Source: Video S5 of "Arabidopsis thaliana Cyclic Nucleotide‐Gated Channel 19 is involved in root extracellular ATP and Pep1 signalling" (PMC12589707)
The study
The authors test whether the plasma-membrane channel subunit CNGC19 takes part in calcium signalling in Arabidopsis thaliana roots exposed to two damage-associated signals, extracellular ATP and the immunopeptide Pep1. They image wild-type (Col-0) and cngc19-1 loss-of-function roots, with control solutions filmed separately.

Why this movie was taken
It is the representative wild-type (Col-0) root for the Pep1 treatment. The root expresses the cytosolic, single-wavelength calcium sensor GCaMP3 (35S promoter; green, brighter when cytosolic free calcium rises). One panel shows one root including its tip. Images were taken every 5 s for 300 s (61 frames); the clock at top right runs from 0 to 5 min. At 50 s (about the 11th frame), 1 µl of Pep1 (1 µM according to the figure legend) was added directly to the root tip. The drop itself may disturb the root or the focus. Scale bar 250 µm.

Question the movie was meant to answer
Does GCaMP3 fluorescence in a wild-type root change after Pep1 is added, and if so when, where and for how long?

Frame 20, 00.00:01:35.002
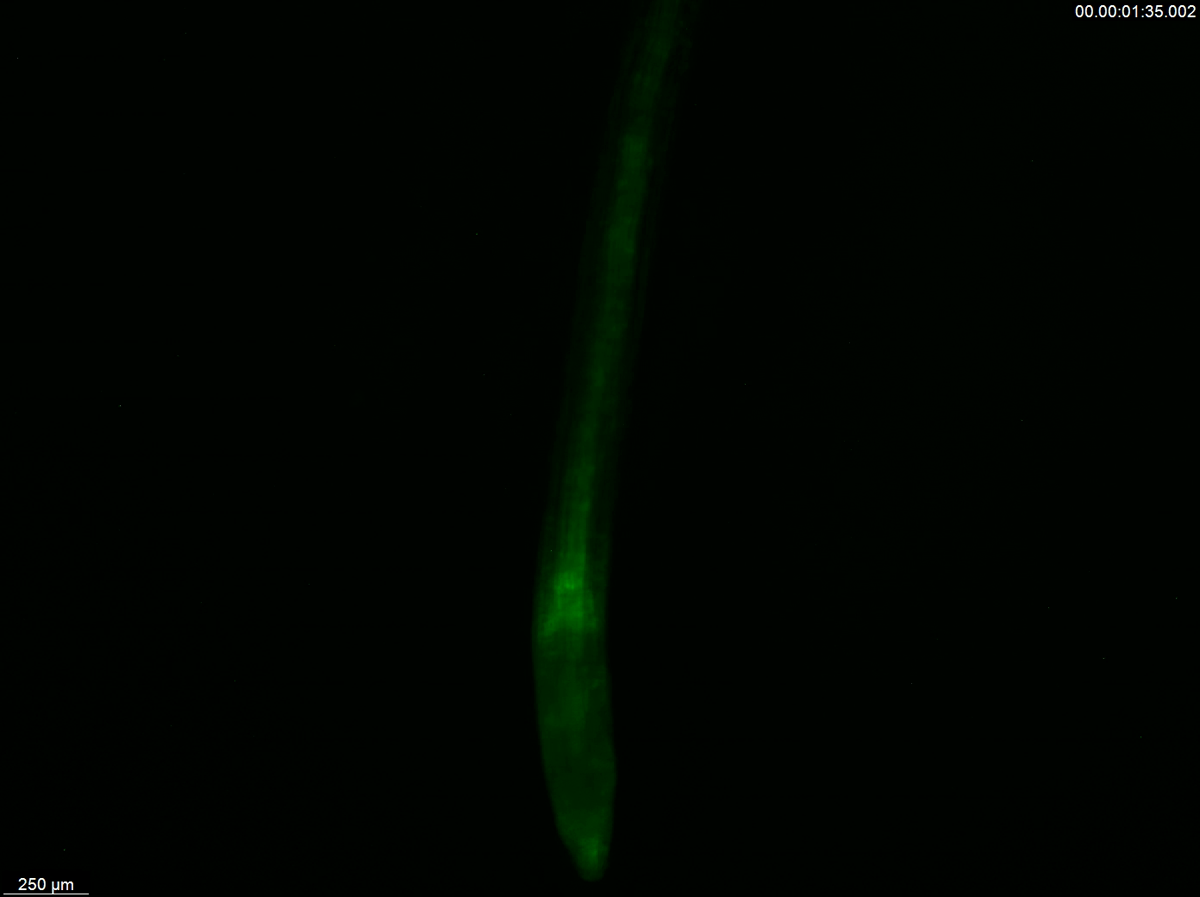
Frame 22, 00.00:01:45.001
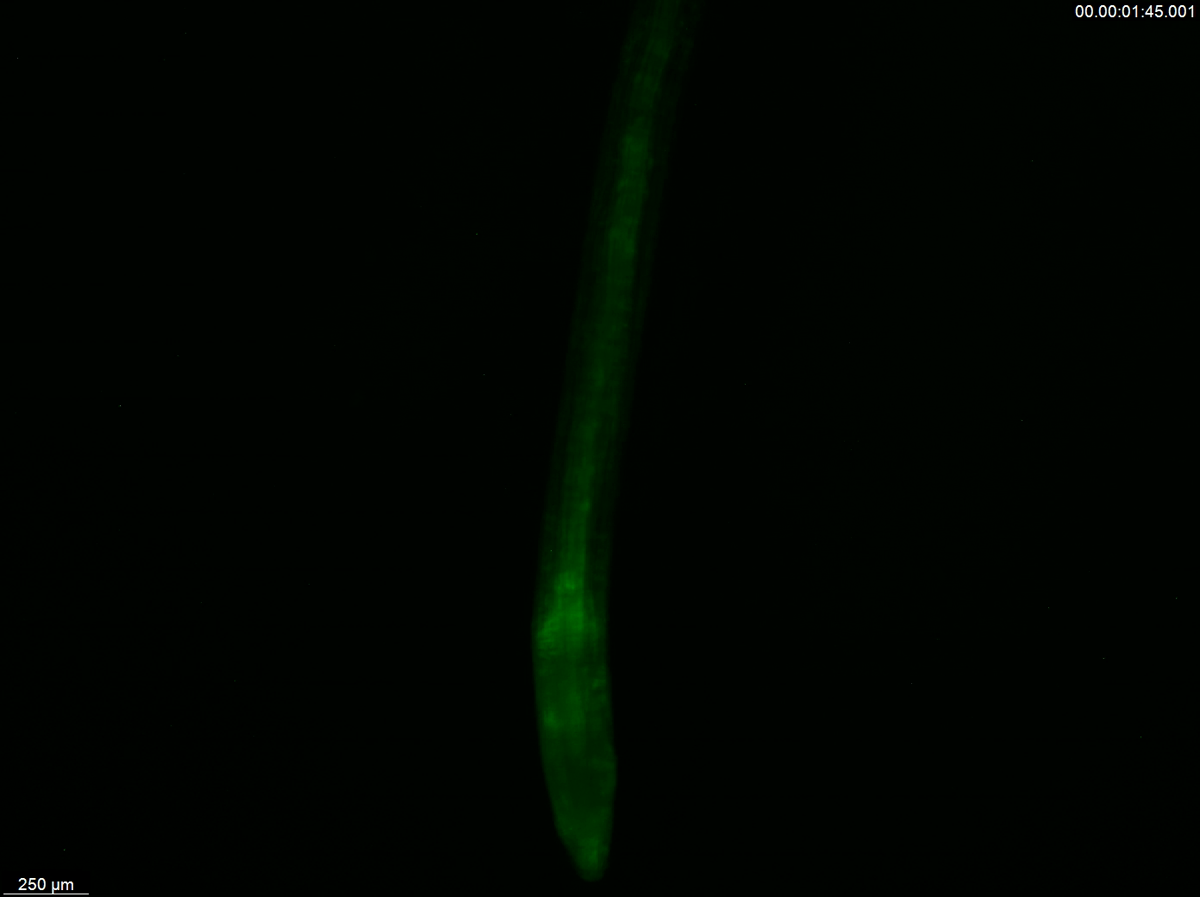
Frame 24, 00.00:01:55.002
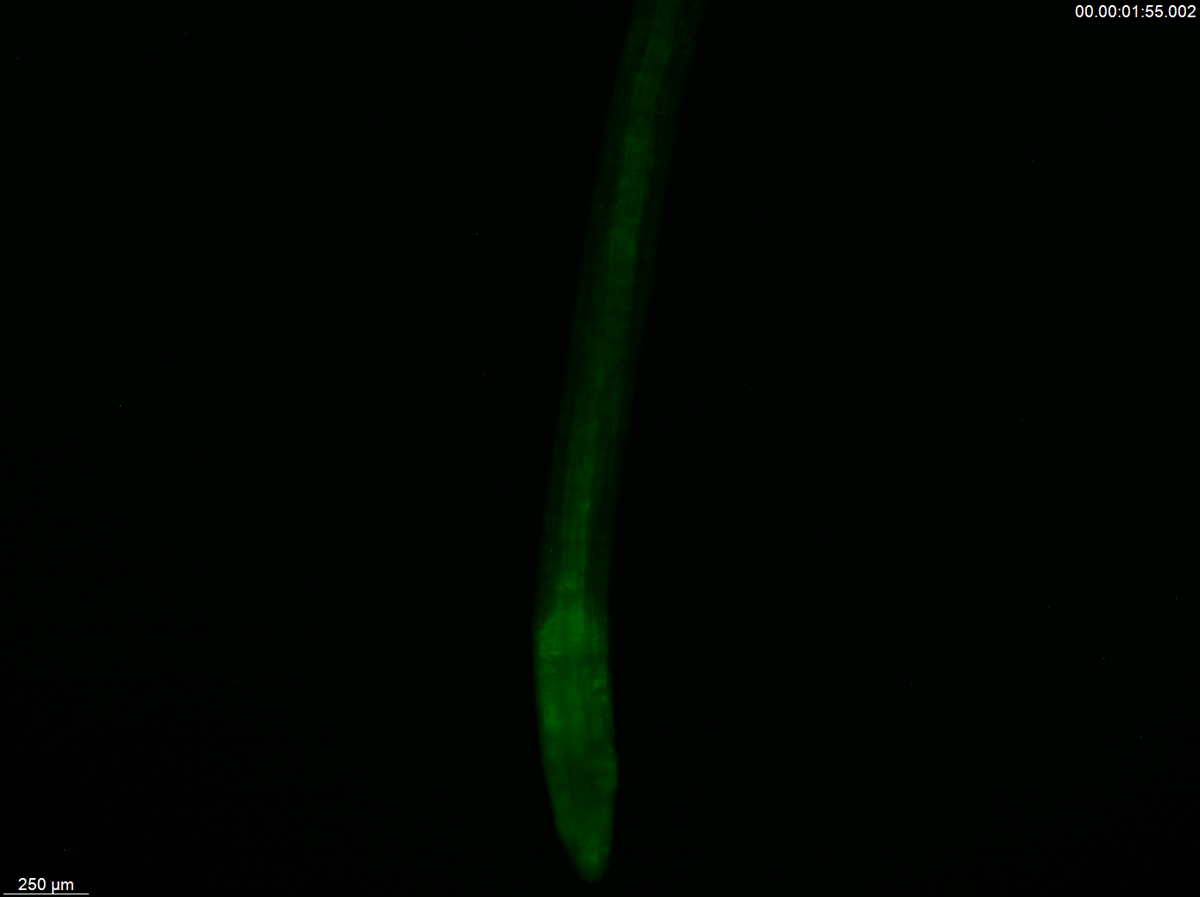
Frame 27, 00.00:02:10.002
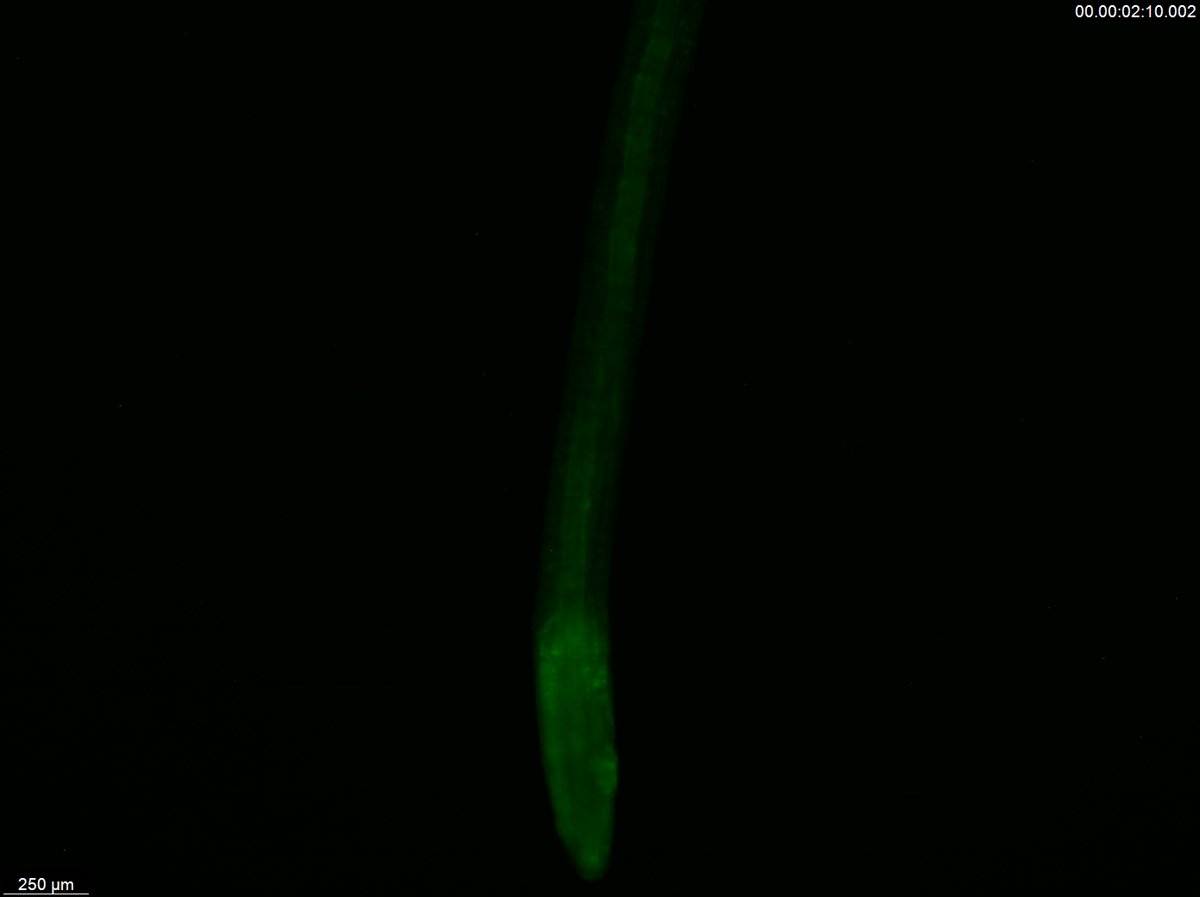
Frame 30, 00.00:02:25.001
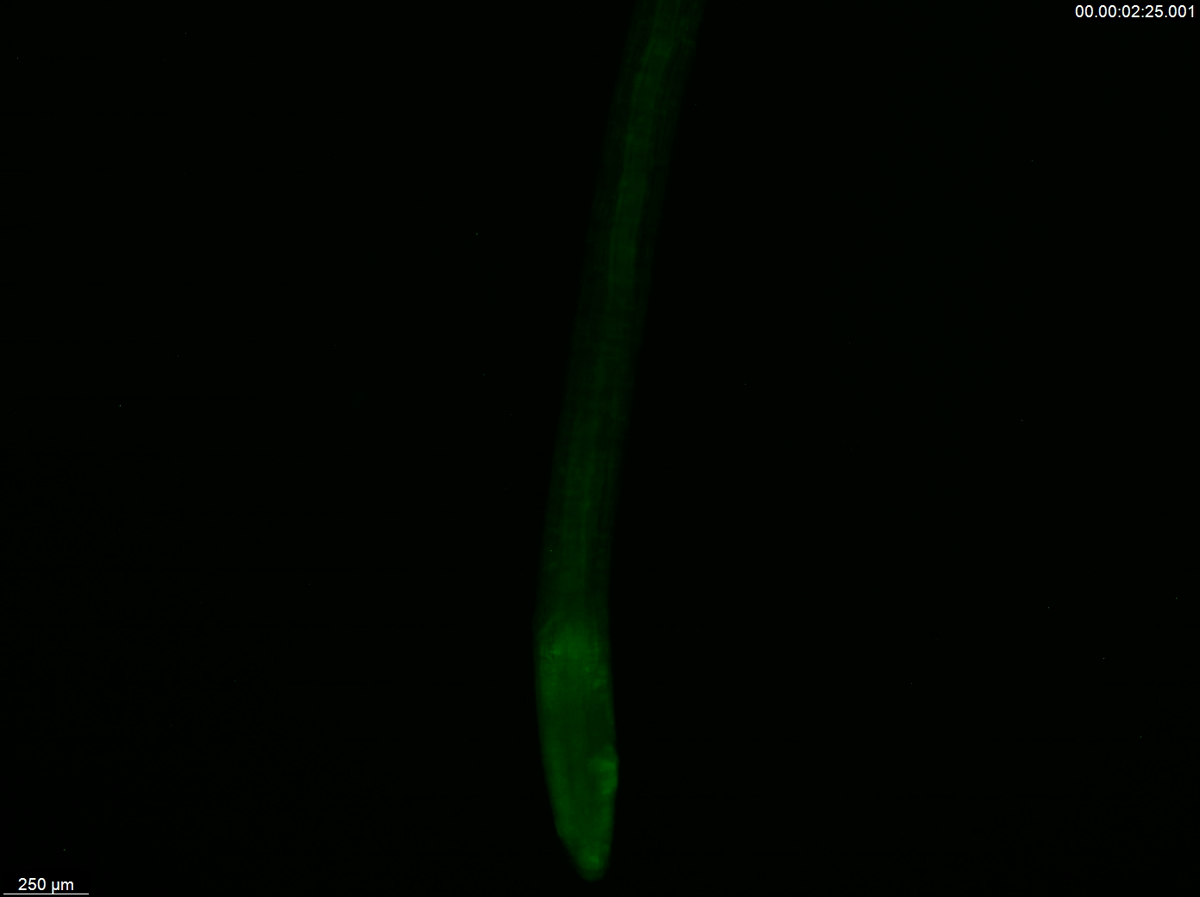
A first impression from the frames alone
The same small flank site appears to start both meristem calcium responses, about 100 s apart. Seen: a compact patch brightens ahead of its surroundings at about 95-110 s (frames 20-23), detached from the main band, then blends in as neighbours rise. At about 190-230 s (frames 42-47) a patch at nearly the same place along the same flank brightens first again, and the second rise extends shootward from it. The notes describe the two patches separately and do not link them. Inference: this may be a fixed local initiation site, with higher receptor or channel density, better peptide access or slight damage, that re-fires once refractoriness ends. A recurrent site differs from a uniform field in which each cell responds at random. Because the response is not simply a front arriving from the older root, the site may act as a local pacemaker. Alternatives are one damaged or loosely attached cap cell, or a spot where the drop collected.

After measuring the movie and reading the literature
One root's tip region rises twice, no pacemaker shown
In one root given the immune peptide Pep1, calcium rose twice, about 109 seconds apart, in a zone roughly 0.4 mm behind the tip; both times that zone rose before the tissue just beside it along the root, but the centre was level with or ahead of the sides the first time and both sides rose before the centre the second, so a single trigger spot is not shown.

The key test, mapping onsets in other wild-type Pep1 roots, cannot be run: the set holds one such root. What follows is 1 root and 2 calcium rises.

The first reader proposed that one small flank site starts both meristem rises and may be a pacemaker. The patches are real. A compact left-flank patch stands out at frames 21-23 and a longer one at frames 42-47, centred about 440 and 395-415 um from the tip. They overlap but are 30-40 um apart, while tissue there moved at most 0.2 px. Rises of 30-50 counts stand against noise of 0.34, and the patch is not bright beforehand.

The left flank is locally early in 2 of 2 rises but alone in 0 of 2. In the first it reaches half height at 98 s, 8-9 s before flank tissue on either side, but the centre is there at 95-96 s, a tie at 5 s per frame. In the second it reaches half height at 205-207 s and the opposite flank at 205 s, while the centre waits until 222-224 s. Signal then moves both shootward and tipward at roughly 4 um/s.

Some measurements count against a neat initiation zone. Tissue 720-780 um from the tip is earlier in the first rise, the cap is earlier in the second, and the centre further back precedes the centre here in the second. Early-pixel overlap between rises is twice chance at 25% rise, near chance at 50% and below it at 75%; no permutation test was run. A shared site is thus unsupported rather than excluded.

In other movies, 0 of 4 clearly show the pattern. The cngc19-1 Pep1 root has one rise at this level, mainly from older tissue, with a slight local lead near 360 um. The wild-type eATP root has a small unresolved second bump on one flank. The NaCl control shows one large transient at 420-540 um that mostly trails the 600 um level; the medium control shows none. The region may simply be excitable.

The nearest known result is the source paper: its Fig. S5 legend reports apical Pep1 peaks at 70, 135 and 255 s averaged over 15 roots, so repeated rises are reported. The figure panels, embedded in Word, could not be displayed. ATP studies describe apex-first, partly autonomous rises and unsynchronised cell oscillations. Searches found no mapped recurrent level for Pep1.

Verdict: observation partly confirmed, pacemaker not supported. Cause, cell layer and refractoriness are untested. What is left as new is the position and tissue order of the early zone in one root.

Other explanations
1) Fixed local pacemaker or one damaged cap cell on the left flank. For: largest early gain there in 2 of 2 rises, overlapping zones, 138 vs 63 overlap at 25% rise. Against: centre ties or leads in rise 1, right flank ties in rise 2, zones shift 30-40 um, no excess overlap at 50% and a deficit at 75%. A damage test (propidium iodide) cannot be run. About 13%.
2) Non-specific response of this region to the drop. For: the Col-0 NaCl control gives a large transient at 420-540 um, and its right side at 420 um is locally early (104 vs 112 s at 480 um). Against: it mostly trails the 600 um level (87-99 s), does not recur, and the medium control shows no such transient, though that root has focus/drop steps. About 14%.
3) Uneven peptide arrival or drop pooling. For: tip application, one root. Against: does not readily explain opposite flanks together about 100 s later; not tested directly. About 10%.
4) Focus, thickness or drift artefact. Against: stable texture and rise-and-fall traces. About 3%.

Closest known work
Nearest: PMC12589707 (source, opened at passages and supplement legends): same root and dose, repeated apical Pep1 peaks averaged in one ROI. Left as new: only the position and centre/flank order of the early zone, in 1 root.
PMC10286661 (opened at passages): eATP; first apical mm gives the first rise, a partly autonomous second is sub-apical at about 2.5 mm. Same: spatially distinct phases and waves. Differs: ATP, second rise elsewhere.
PMC6943698 (opened at passages): eATP; initial rise at the apex with a significant part from lateral root cap and meristem; non-synchronised single-cell oscillations underlie averaged signals. Differs: ATP, no recurrent level mapped in the passages read.
PMC7503278 (opened at passages): cell-type GCaMP3; signatures differ by tissue and zone. Differs: no Pep1 or repeated initiation in the passages read.
PMC7474276 (opened at passages): Pep1 induces immune markers across root zones; no calcium origin in the passages read.
PMC11684079 (opened at passages): Pep1 raises PEPR1/2 transcripts in roots within 1 h; no calcium origin in the passages read.

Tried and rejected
Drift between the rises: rejected. Bright baseline spot: rejected. Direct arrival of the older-root band at this level: rejected for rise 1, since tissue between is later. Unique left-flank origin: not supported, though not excluded.
Other movies. cngc19-1 Pep1: the first rise comes mainly from older tissue, but left and centre at 360 um (138 s) are some 6 s ahead of the left at 420 um (144 s), a hint of a local early zone; no second rise at 420-540 um, small ones at 120-180 um (3-5 counts, left) and in the centre at 660-780 um (9-11 counts). Col-0 eATP: first rise almost synchronous (63-69 s) with flanks 1-5 s before centre; a second bump at 440 um on the right (about 115 to 135 counts, around 115-135 s) but hardly at the centre and not on the left; the printed second-window table was cut off, so its origin is unresolved and my earlier 'no comparable second firing' was too strong. Columella saturated there. Col-0 medium control: drop/focus steps only. A check crashed and was redone; checks repeated 5-6. Videos S2, S4 and S8 were not opened.

